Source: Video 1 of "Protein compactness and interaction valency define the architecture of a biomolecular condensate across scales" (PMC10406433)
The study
The authors combine molecular dynamics simulations, an analytical model and light microscopy of purified protein to study condensates made by the disordered N-terminal fragment of Saccharomyces cerevisiae Lge1 (residues 1-80). They compare wild type with mutants in which all arginines are changed to lysine (R>K) or all tyrosines to alanine (Y>A).

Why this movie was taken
It is part of the basic description of the wild-type condensates; Video 2 is the R>K counterpart. There are no cells: the sample is recombinant wild-type Lge1 1-80, made in E. coli, at 1 µM in solution. Single grey-scale panel, with no fluorescent marker shown; the methods describe DIC imaging on glass-bottom slides, but the mode and exact buffer for this movie are not stated. The printed clock runs from 00:00 to 02:00, probably minutes:seconds (unit not stated). The file has 261 frames, of which about 62 are distinct. Scale bar 5 µm.

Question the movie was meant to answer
How do the wild-type condensates behave over time in solution, including when they come into contact?

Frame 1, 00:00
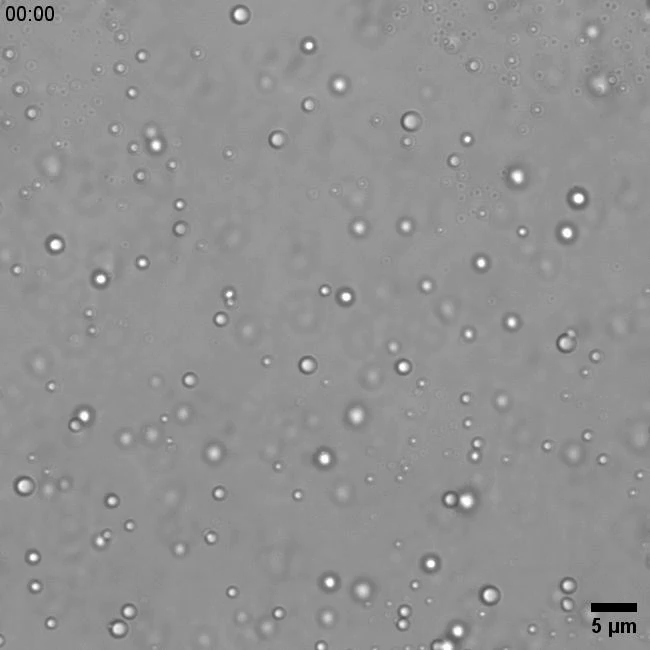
Lge1 1-80 has already phase-separated: the purified protein has split into a dilute solution and dense, protein-rich droplets, visible without a label because their refractive index differs from the buffer's. In yeast, Lge1 is known to partner the ubiquitin ligase Bre1 in ubiquitinating histone H2B, and its disordered N-terminal region drives condensation. This fragment has no fixed fold; its many arginines and tyrosines probably act as stickers, making brief, multivalent contacts between chains, which the R>K and Y>A mutants are designed to test. If those contacts exchange quickly, the condensate should behave as a liquid, with surface tension rounding it and merging droplets that touch; if they are long-lived, touching droplets should stick without fusing.

The in-focus condensates are nearly all round, as surface tension would make them, and range from specks well under 1 µm to about 2 µm across. Their mixed sizes fit growth by protein uptake, fusion or both, but one frame cannot separate these. Many are blurred, so they lie at different depths, suspended in the solution. Several pairs appear side by side or overlapping, but some may only be stacked at different heights. Roundness alone does not prove fluidity; the coming contacts will test it.

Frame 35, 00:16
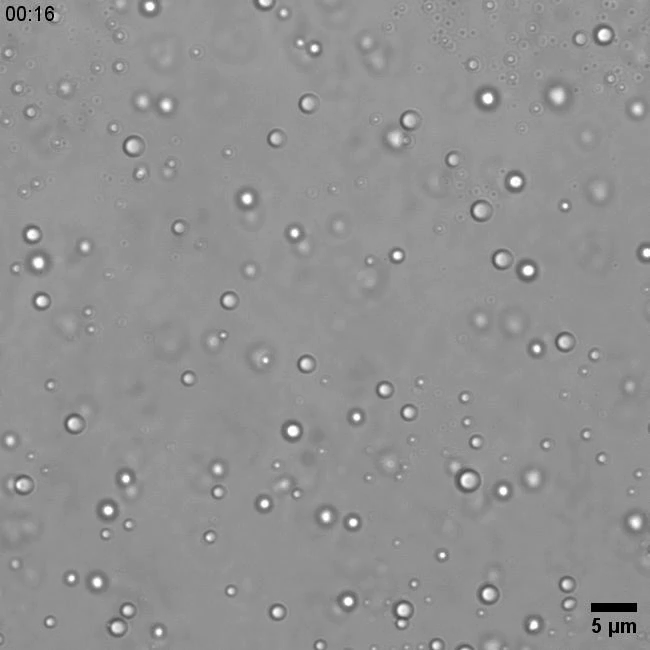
Wild-type Lge1 1-80 droplets now pass the fluidity test: at least eight pairs fuse and become round by 00:14. Two mergers are caught partway. Above and right of centre, a resting droplet and a smaller one, separate at 00:02, form one oval body at 00:04 and a round droplet at 00:06. Left of centre, a two-lobed outline at 00:04 is also one round, larger droplet at 00:06. Rounding therefore takes about two seconds or less, if the clock reads minutes:seconds, so sticker contacts probably break and re-form fast enough for surface tension to drive flow.

Many droplets hold their positions and probably rest on the glass, and several grow there by capturing arrivals; at the upper left, a tiny resting droplet is replaced by one about 2 µm across by 00:04. In the lower right half, two neighbours fuse while still drifting, and their product stops by 00:10, probably having sunk to the glass. Yet a few close neighbours remain separate, perhaps because they are not truly touching, so proximity alone does not ensure fusion.

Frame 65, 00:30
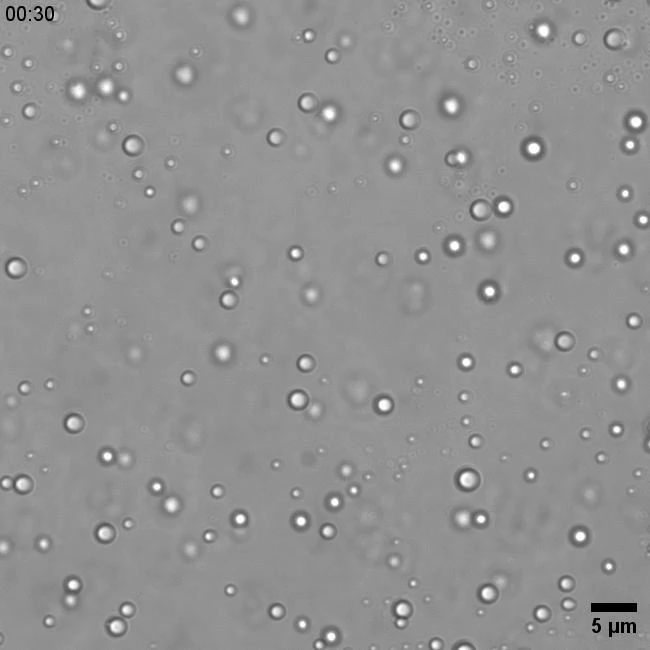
Wild-type Lge1 1-80 droplets keep fusing while others diffuse and settle. At the left edge, a large mobile droplet overlaps a small resting one at 00:18, and by 00:20 a single round droplet about 2 µm across sits where the small one was. Resting droplets at the upper left and lower left capture mobile neighbours in the same way by 00:20 and 00:28, probably held in place by their adhesion to the glass. Below and right of centre, two droplets still apart at 00:26 form a two-lobed body at 00:28 and one round droplet at 00:30. That product is still out of focus, so it is probably suspended, and fusion does not seem to need the glass.

Unfused droplets wander several micrometres in 14 s, about what Brownian motion predicts at this size. A close pair right of centre at 00:16 parts intact, and another droplet hovers against a large resting one from 00:22, shifting in and out of focus, so it probably sits at a different height.

Resting droplets that meet no partner keep their size, so protein transfer through the solution is too slow to see here.

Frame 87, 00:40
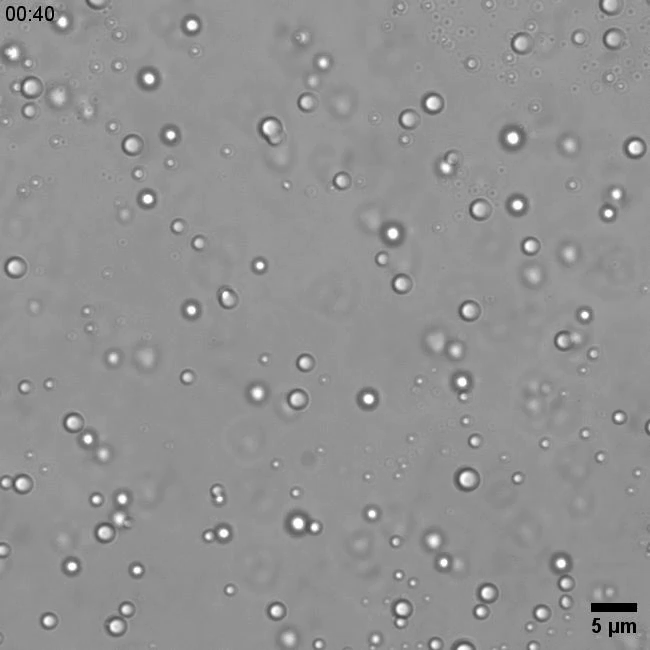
Wild-type Lge1 1-80 droplets keep settling and meeting, and several encounters end in fusion. Two lower-central droplets come together at 00:32, and a larger, single one occupies their place by 00:34. Three resting droplets also widen as a neighbour at their edge disappears: one at the lower left by 00:36, and one left of centre and one near the bottom by 00:40. The bottom pair sat side by side from 00:32 to 00:38, then merged within two seconds, so the wait before contact outlasts the flow that follows; a thin solution gap probably kept sticker contacts from bridging the two surfaces.

Other encounters fail. Just above the large resting droplet right of centre, a suspended droplet passes directly over a small resting one at 00:34, and both are separate again at 00:36, so overlap can mean different heights. The large droplet's hovering neighbour comes beside it near the same focus at 00:34, then drifts away.

Above and left of centre, a droplet approaches a resting one as it sinks, and by 00:40 they form a two-lobed outline. This could be a fusion caught before rounding or a stacked pair; whether it rounds up will decide.

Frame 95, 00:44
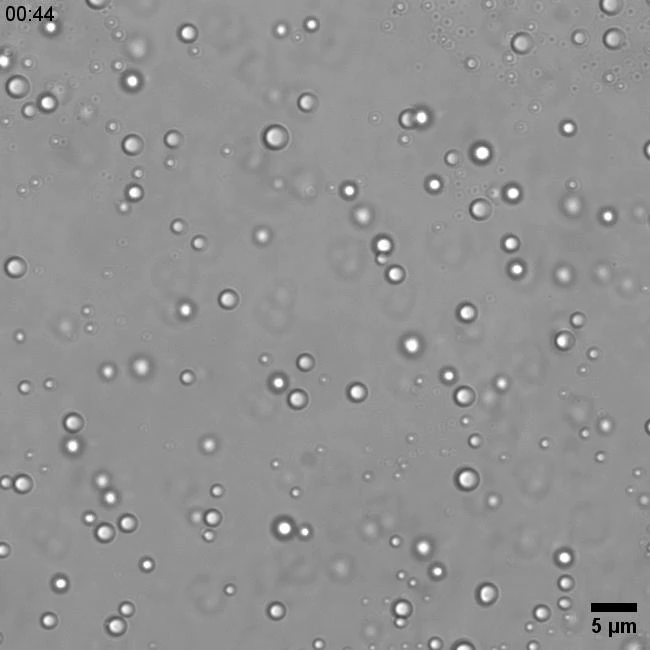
Wild-type Lge1 1-80 droplets now fuse repeatedly. The two-lobed pair above and left of centre is one round droplet, nearly 3 µm across, by 00:42, so it was probably a fusion caught before rounding, not merely a stack. At the lower left, two suspended droplets that were separate at 00:40 form one elongated body at 00:42, and a nearly round one by 00:44. Relaxation within about two seconds, here without help from the glass, supports surface tension driving protein flow.

Near the upper left edge, at the lower left and right of lower centre, by 00:42 a larger droplet occupies the spot where a small resting one sat, so the small one was probably anchored and held the merged droplet there. Near the bottom right, a side-by-side pair still separate at 00:42 is one slightly oval body by 00:44. Delayed fusion like this fits a thin solution film draining before sticker contacts can bridge the gap.

Other overlaps remain unresolved, including a sharp and a blurred droplet above and right of centre. Some sharp droplets also drift or blur again, so sharp focus alone does not prove landing.

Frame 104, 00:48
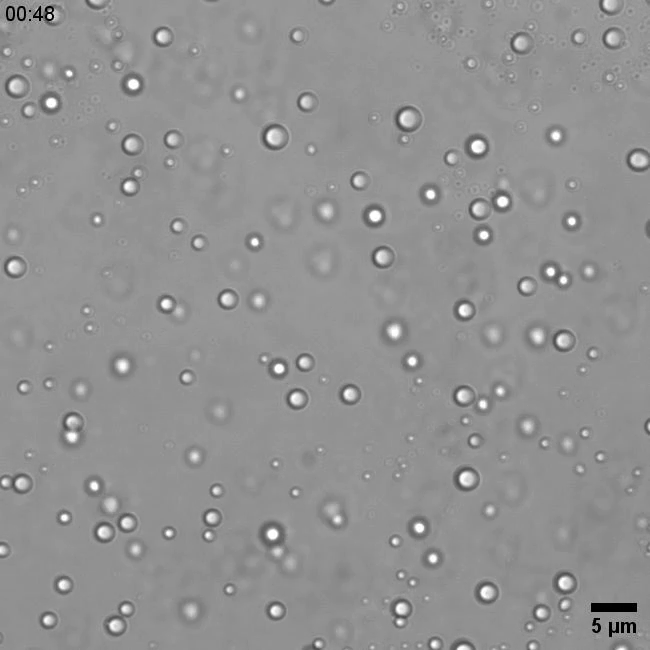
Wild-type Lge1 1-80 droplets resting on the glass capture more suspended ones. The overlap left unresolved above and right of centre was probably a fusion in the making: one round droplet, nearly 3 µm across, occupies the spot by 00:46. Near the bottom right, a drifting droplet reaches a resting one at 00:46, and by 00:48 a single larger droplet remains, roughly the size expected if their volumes simply added.

At the centre, a larger mobile droplet meets a small stationary one, making a two-lobed outline at 00:46 and one round droplet at 00:48. The product sits at the small partner's position, as if that partner's adhesion to the glass pulled the larger one in. Rounding again finishes within about two seconds, so sticker contacts must rearrange quickly.

Contact still does not guarantee fusion: touching pairs at the left edge and bottom persist. A new overlap at the lower left may be stacking.

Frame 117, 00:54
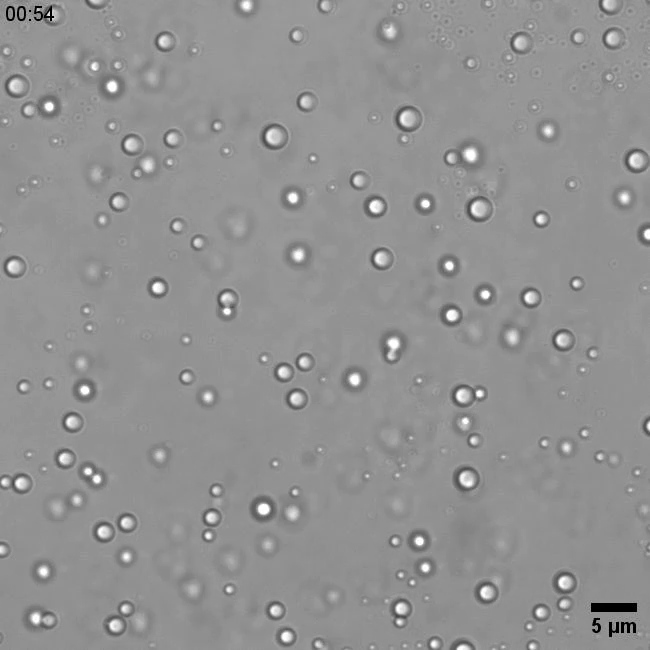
Two pairs of wild-type Lge1 1-80 droplets fuse, one of them caught partway. Above and right of centre, a resting droplet and its adjacent neighbour become one oval body by 00:50, elongated along the line that joined them, and a round droplet by 00:52, close to the size expected if their volumes simply added. The oval shows two merged interiors still relaxing under surface tension, slowed by the condensate's viscosity. Sticker contacts presumably break and re-form during this flow, within the same few seconds. Left of centre, two drifting droplets come side by side at similar focus at 00:52 and are one larger droplet by 00:54, still out of focus, so fusion again proceeds away from the glass.

Other encounters stay unfused. The lower-left overlap parts by 00:50, so it was probably stacking. Left of centre, a small droplet moves around a resting one's edge from 00:50 without merging, so their surfaces may not be in contact. A new two-lobed pair near the centre could be fusing or stacked. Just below centre, a sharp droplet drifts and blurs again, so it had not attached firmly to the glass.

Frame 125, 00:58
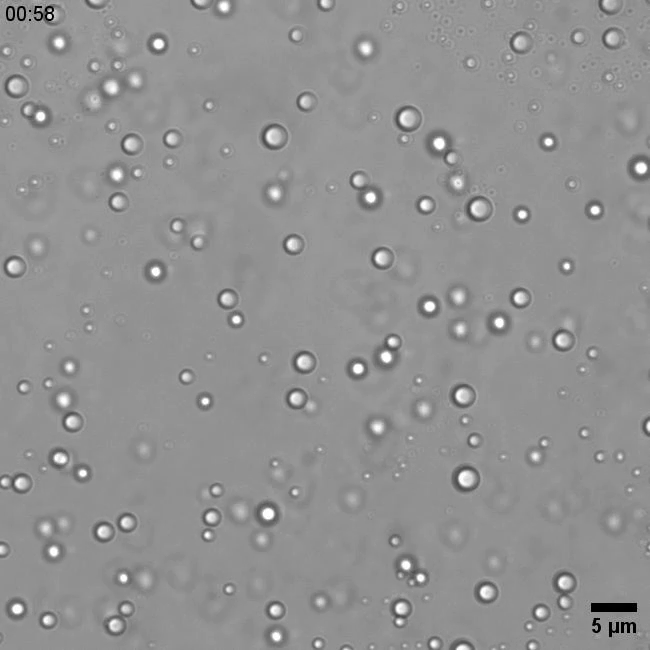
Wild-type Lge1 1-80 droplets fuse again, but many of this interval's overlaps turn out to be passing encounters. Just left of centre, the left-hand droplet of a neighbouring pair moves up against its partner by 00:56, and one round droplet, about 2.5 µm across, replaces them by 00:58. Its size fits simple addition of their volumes, and it sits where the right-hand partner was, so that partner was probably anchored to the glass. Right of centre, the small droplet touching a larger one is gone by 00:56, probably absorbed.

The large droplet below and right of centre probably absorbs another. A second bright spot lies inside its outline at 00:56 and is gone by 00:58, when the large droplet is wider by several percent, which a droplet merely passing overhead would not explain.

The two-lobed pair near the centre was stacked: its droplets overlap more at 00:56, then reappear separately. Left of centre, the small droplet circling its resting neighbour also leaves, so sticker contacts had not joined them.

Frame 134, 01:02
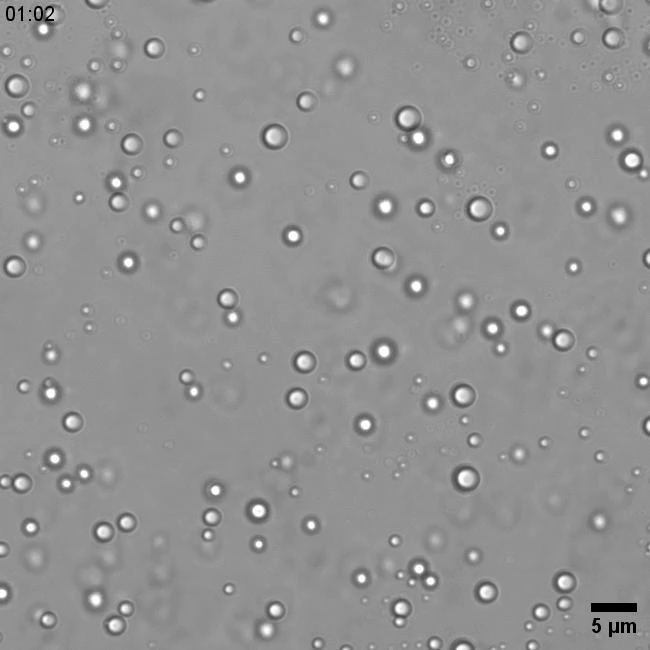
Wild-type Lge1 1-80 droplets are mostly testing contacts in this interval, with one probable fusion. Just below centre, a close pair at 00:58 is a single round, brighter droplet by 01:00, and the smaller partner does not reappear by 01:02. The product then shifts by less than 1 µm and stays out of focus, so it is probably suspended or only loosely attached. That suggests anchoring to the glass is not required for fusion, and that rounding is again too fast to catch.

Other droplets come together without a clear outcome. Above and right of centre, one now covers a small resting droplet, and another sits beside a large one without merging. A blurred droplet slides over the resting droplet just above centre, leaving a displaced rim that fits stacking better than flow. A droplet above and left of centre, sharp at 00:58, moves and defocuses, so it had not attached firmly. Near the top left another sharpens, probably settling.

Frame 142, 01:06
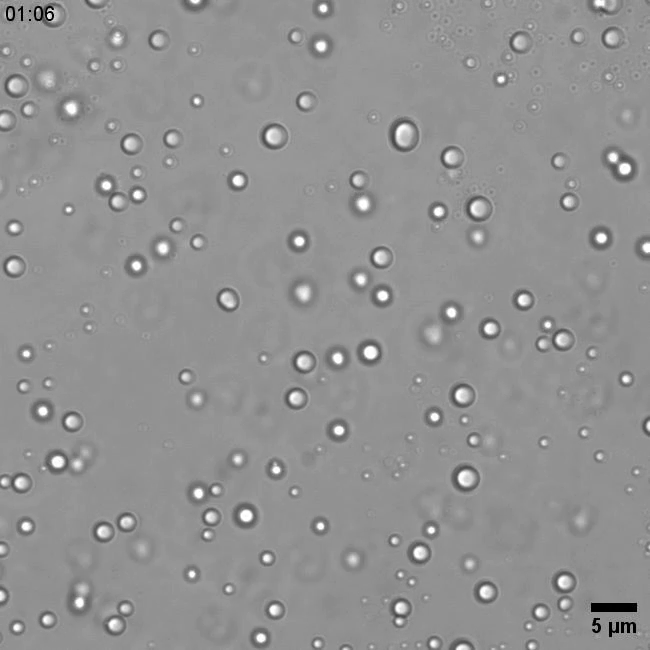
Wild-type Lge1 1-80 droplets undergo a burst of fusion, with two mergers caught before they have rounded. Above and right of centre, the large droplet and the neighbour that hovered at its edge through 01:04 become one oval body by 01:06, roughly 2.8 by 3.5 µm. It lies nearly 2 µm from the large droplet's former position, over a small resting droplet that is no longer visible. That droplet probably joined too, its adhesion to the glass pulling the merged protein over. Left of centre, a close pair becomes one slightly oval droplet. Surface tension should round both within seconds if the interiors stay fluid.

Two further pairs fuse while mobile. At the lower left, two of three neighbouring suspended droplets become one larger, slightly elongated body by 01:04. Near the bottom, another pair is single by 01:04 and its product drifts over 1 µm, more evidence that fusion needs no firm anchoring. The droplet covering a small resting one right of the oval sharpens there, probably having absorbed it.

The rim beside the droplet just above centre was stacking: its overlapping neighbour moves off. Right of centre, a small droplet settles against a larger one without fusing.

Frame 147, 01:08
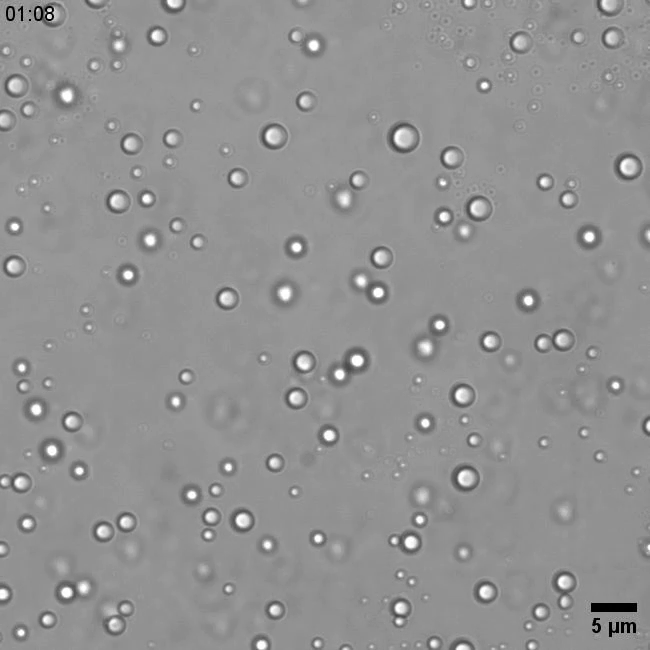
Wild-type Lge1 1-80 droplets complete both mergers caught at 01:06. The large oval above and right of centre is now round, just over 3 µm across and about the size expected if its volume was conserved, and the smaller oval left of centre is also round. Surface tension therefore relaxes even the largest bodies within about two seconds, so their interiors remain fluid, probably because sticker contacts keep exchanging.

New fusions follow. The touching pair toward the upper right becomes one round droplet almost 3 µm across. In the trio at the upper left, the upper droplet is gone and the lower one is visibly larger, while the third drifts away. Below and left of centre, a droplet overlapping a tiny one becomes a single sharp droplet at the tiny partner's spot, again suggesting capture on the glass.

Near the bottom, a mobile droplet comes against a small stationary one without fusing. The small droplet above the close pair at right has vanished; absorption and departure are both possible.

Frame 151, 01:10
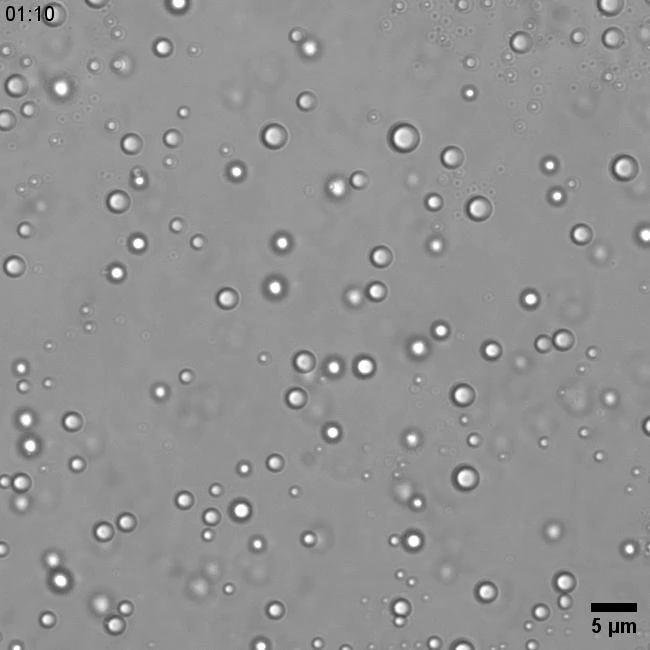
Wild-type Lge1 1-80 droplets mostly return to diffusing and testing contacts, with one probable fusion. At the lower left, two touching suspended droplets at 01:08 are replaced at 01:10 by one larger, slightly elongated body, while the other droplets around them can still be accounted for. It again forms away from the glass.

Other neighbours do not join. The close pair just below centre separates by about 3 µm, and the pair toward the right edge changes orientation without merging. Sticker contacts had therefore not bridged them; most likely a layer of dilute solution, or a height difference, kept them apart.

The large products of the last fusions stay round. The one above and right of centre holds its position, consistent with adhesion to the glass, whereas the one toward the right edge shifts about 0.5 µm, so it is probably loosely attached.

One droplet toward the right sharpens to over 2 µm, probably settling, while one at the upper left blurs, so it was not firmly attached. Near the large resting droplet at the upper left, a mobile droplet now overlaps a small one in a two-lobed outline: either stacking or early fusion.

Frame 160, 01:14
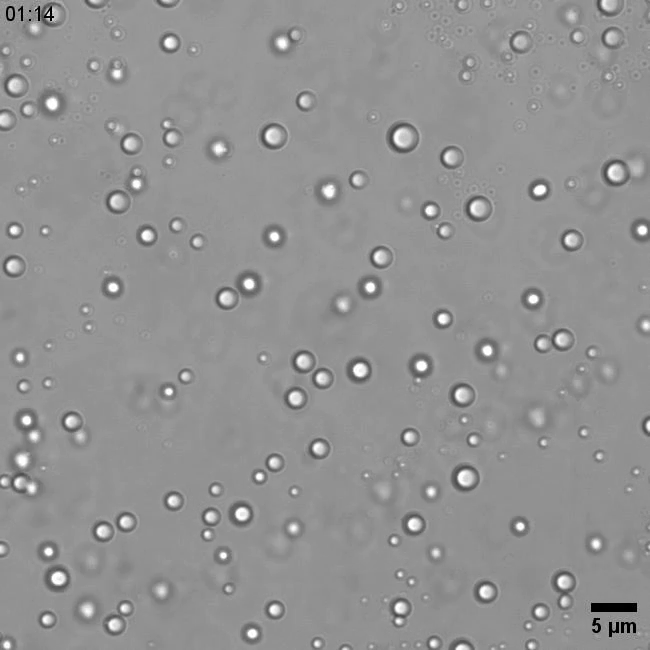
Wild-type Lge1 1-80 droplets probably fuse once more, again caught before rounding. Two droplets toward the right, still about 4 µm apart at 01:12, are replaced by one slightly oval droplet between their former positions at 01:14. If both joined, approach and near-complete relaxation took under two seconds, consistent with sticker contacts that rearrange quickly. Below centre, a drifting droplet sharpens exactly where a tiny stationary one sat, so that speck, probably anchored to the glass, seems to have captured it.

Other contacts fail. The two-lobed outline at the upper left at 01:10 was not fusion: both droplets reappear side by side. Near the top, a blurred droplet passes over a small resting one and emerges on its other side, so they were at different heights. Near the centre, a droplet settles between two large resting ones without merging, perhaps held off by a thin solution film. The large droplet near the right edge drifts almost 1 µm more, supporting loose attachment.

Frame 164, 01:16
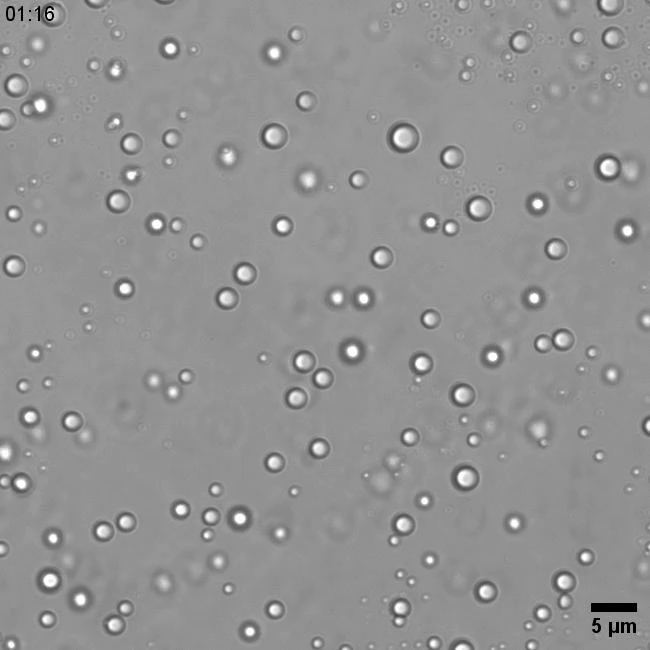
Wild-type Lge1 1-80 droplets probably complete two small captures while many others keep diffusing. Below and left of centre, the smaller of a touching pair is gone and its partner, still in place, looks slightly larger, so it was probably absorbed. At the lower left, a sharp resting droplet loses the blurred neighbour overlapping its edge, through fusion or departure. The slightly oval droplet toward the right now appears round after moving more than 1 µm, which fits surface tension completing the merger suspected at 01:14.

Near misses continue. Left of centre, a droplet about 2.5 µm across sharpens, probably settling, but moves slightly away from its resting neighbour instead of merging. Near the top, another close pair parts. The droplet lodged between two large ones near the centre remains separate, so a solution film, if that is the barrier, can outlast this interval. The large droplet near the right edge shifts about 1 µm more, confirming that its attachment is loose at most.

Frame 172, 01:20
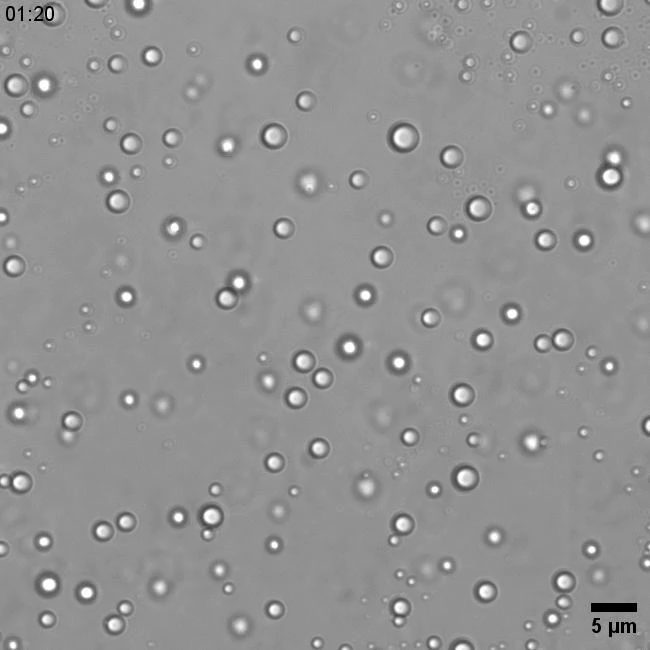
Wild-type Lge1 1-80 droplets fuse at several sites, mostly onto resting partners. Toward the lower left, a mobile droplet comes against a small resting one at 01:18, and by 01:20 a single round droplet, about 2.5 µm across, sits at the resting partner's position. At the upper left, two small resting droplets that lay under blurred ones at 01:16 are each a single wider droplet by 01:18. At the lower left, the droplet that lost its blurred neighbour at 01:16 is also wider by 01:18, so that neighbour was absorbed rather than lost. All fit one partner being held by the glass, with surface tension completing each merger within about two seconds.

Adhesion is not permanent, however: left of centre, a small droplet that had rested since the start lifts off and drifts away by 01:20. A tiny droplet beside the lower-left product remains separate, so a larger neighbour does not automatically absorb whatever lies beside it.

Left of centre, a mobile droplet now covers its small resting neighbour; capture or stacking are both possible. Two overlaps at the upper left part without fusing. The lodged droplet near the centre and the close pair at right still resist fusion, so whatever separates them is persistent.

